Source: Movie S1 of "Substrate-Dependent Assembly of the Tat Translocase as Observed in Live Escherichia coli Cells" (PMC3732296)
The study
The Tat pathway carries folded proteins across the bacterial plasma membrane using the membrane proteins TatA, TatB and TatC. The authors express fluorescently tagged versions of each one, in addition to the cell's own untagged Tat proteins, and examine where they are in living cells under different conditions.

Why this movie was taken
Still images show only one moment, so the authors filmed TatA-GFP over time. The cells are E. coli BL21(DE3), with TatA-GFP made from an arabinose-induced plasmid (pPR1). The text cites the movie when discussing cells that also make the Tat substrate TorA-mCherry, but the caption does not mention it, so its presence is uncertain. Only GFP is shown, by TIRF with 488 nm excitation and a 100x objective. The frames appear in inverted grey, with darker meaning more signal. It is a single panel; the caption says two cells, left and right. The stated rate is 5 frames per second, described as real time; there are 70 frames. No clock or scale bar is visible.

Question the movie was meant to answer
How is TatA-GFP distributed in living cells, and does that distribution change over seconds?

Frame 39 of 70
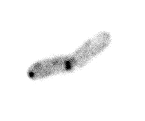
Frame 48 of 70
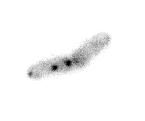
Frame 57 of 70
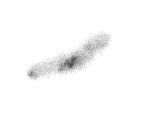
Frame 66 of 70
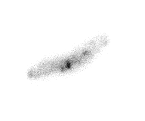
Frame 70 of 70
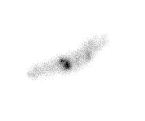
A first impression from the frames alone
A roaming TatA-GFP cluster gives way to one that stays beside the division site. Frames: in frames 1-12 a cluster crosses the left cell's width repeatedly and travels more than a cell width toward the junction. From about frame 34, and most clearly from frame 39, an intense cluster stays in a narrow zone beside the junction, losing its compact form only briefly (frames 36 and 57). Identity between the two periods is not secured. Knowledge: the septal amidases AmiA and AmiC are Tat substrates, and tat mutants separate poorly, so Tat activity matters for cell separation. Inference: the cluster may be held by new-pole curvature, division proteins, local substrate demand or simple crowding. An inert aggregate lodged there would look the same.

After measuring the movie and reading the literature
Export-protein cluster settles beside bacterial division site
In one bacterium, bright clusters of the export protein TatA first roam and later one stays for about seven seconds beside the presumed division site; the authors' caption already reports a new cluster forming there, and what holds it is untested.

The Tat machinery exports folded proteins, and its TatA component gathers into bright membrane foci. The first reader saw a focus roam the left cell and later a bright one stay beside its neighbour. Both are in the pixels, once: one focus, one side of one presumed junction. No septum marker, many-cell comparison or mutant movie exists here, so the cause of the stay is untested.

In frames 1-13 the linked focus moves from s=21 to 45 px along a 48 px cell; in frames 39-70 the junction focus keeps an axial SD of 0.72 px, and unlinked peaks agree. The brightest non-polar peak lies in the junction zone in 33 of 37 frames from 34 on, against 3 of 13 at the start. Diffusion at the early step size would not stay so confined; a body four times slower could, about 5% of the time. The cell has not frozen, since a second focus still moves in frames 48-54. The signal bleaches by two thirds, clips, and blurs late, none of which pins one focus while another moves.

Several measurements qualify the story. The zone is occupied in 93% of frames 11-24 and 67% of 25-33, and foci merge there around frames 29-32. The longest unbroken steady run in two dimensions is 20 frames. The stay is therefore recurrent occupation of a place, not one particle that stops. The old pole of the same cell is steadier, with a 54-frame run. Yet only 3 of 8 cell ends in the two movies held a focus for about 20 frames: the right side of the junction did not, and the right distal pole lost its foci. Shorter dwells of 8 frames occur away from ends.

The favoured account is coalescence followed by pole-like retention beside the constriction, at 45%. A larger, slower fused cluster in a dead end is close behind. Recruitment by division proteins or by septal Tat substrates such as SufI is possible but disfavoured, because the old pole does at least as well and the junction's other side holds nothing.

The authors saw the event: the Movie S1 legend reports a new cluster forming at the presumed division site of the left cell from several foci. Their still figures show and count TatA-GFP foci but not dwell. Similar positions are printed for E. coli DcuS and B. subtilis TlpA. Only the dwell numbers and the end-by-end count are added, so interest is low.

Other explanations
1. Size or crowding: the coalesced focus is a larger, slower body in a closing dead end (35%). For: merging precedes the stay; a 1 px/frame body stays this confined about 5% of the time; it explains why most ends do not hold a focus. Against: it goes diffuse and re-forms in place.
2. Division-specific recruitment by Tat substrates (AmiA, AmiC, SufI) or divisome proteins (8%). For: SufI-GFP is at the septal ring. Against: the old pole holds a focus better; the other side of the same junction holds none.
3. Inert aggregate (7%). Against: diffuse episodes; in the paper TatA-GFP foci need TatBC and fall with CCCP, 1.79 to 0.36 dots per cell, though not tested on this cluster.
4. Bleaching, focus drift or clipping as the whole cause (5%). All are present but cannot pin one focus while another moves.
5. Free diffusion at the early rate: rejected.

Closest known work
Nearest: PMC3732296 (source, opened): the same cluster in the same cell; only the dwell measurement and end-by-end count are added here.
PMC4280142 (opened): E. coli DcuS-YFP is mobile with transient polar accumulation, and clusters at poles and presumed division regions of filaments; different protein.
PMC4632190 (opened): B. subtilis TlpA accumulates at the septum base and stays at new poles; different species and protein.
PMC2821923 (opened): TatA and TatBC assemblies at poles; no dynamics in the passages read.
PMC5601993 (opened): substrate-induced TatA-YFP oligomers are mobile spots dispersed by CCCP.
PMC2661564 (opened): the Tat substrate SufI is at the septal ring; not the translocase.

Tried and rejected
- Free diffusion at the early rate: rejected; a slow large body is not.
- Global slowing: rejected, a second focus moves in frames 48-54.
- Duplicate frames: none.
- Start at frame 34: revised to recurrent occupation from frame 11.
- A junction-specific stay: not supported, the old pole is steadier.
- A general rule that cell ends retain foci: my first version, narrowed because only 3 of 8 ends did.
- Linking as the source of the stability: unlinked peaks give the same SD.
- Cluster growth: not claimed, signal clips and bleaches.

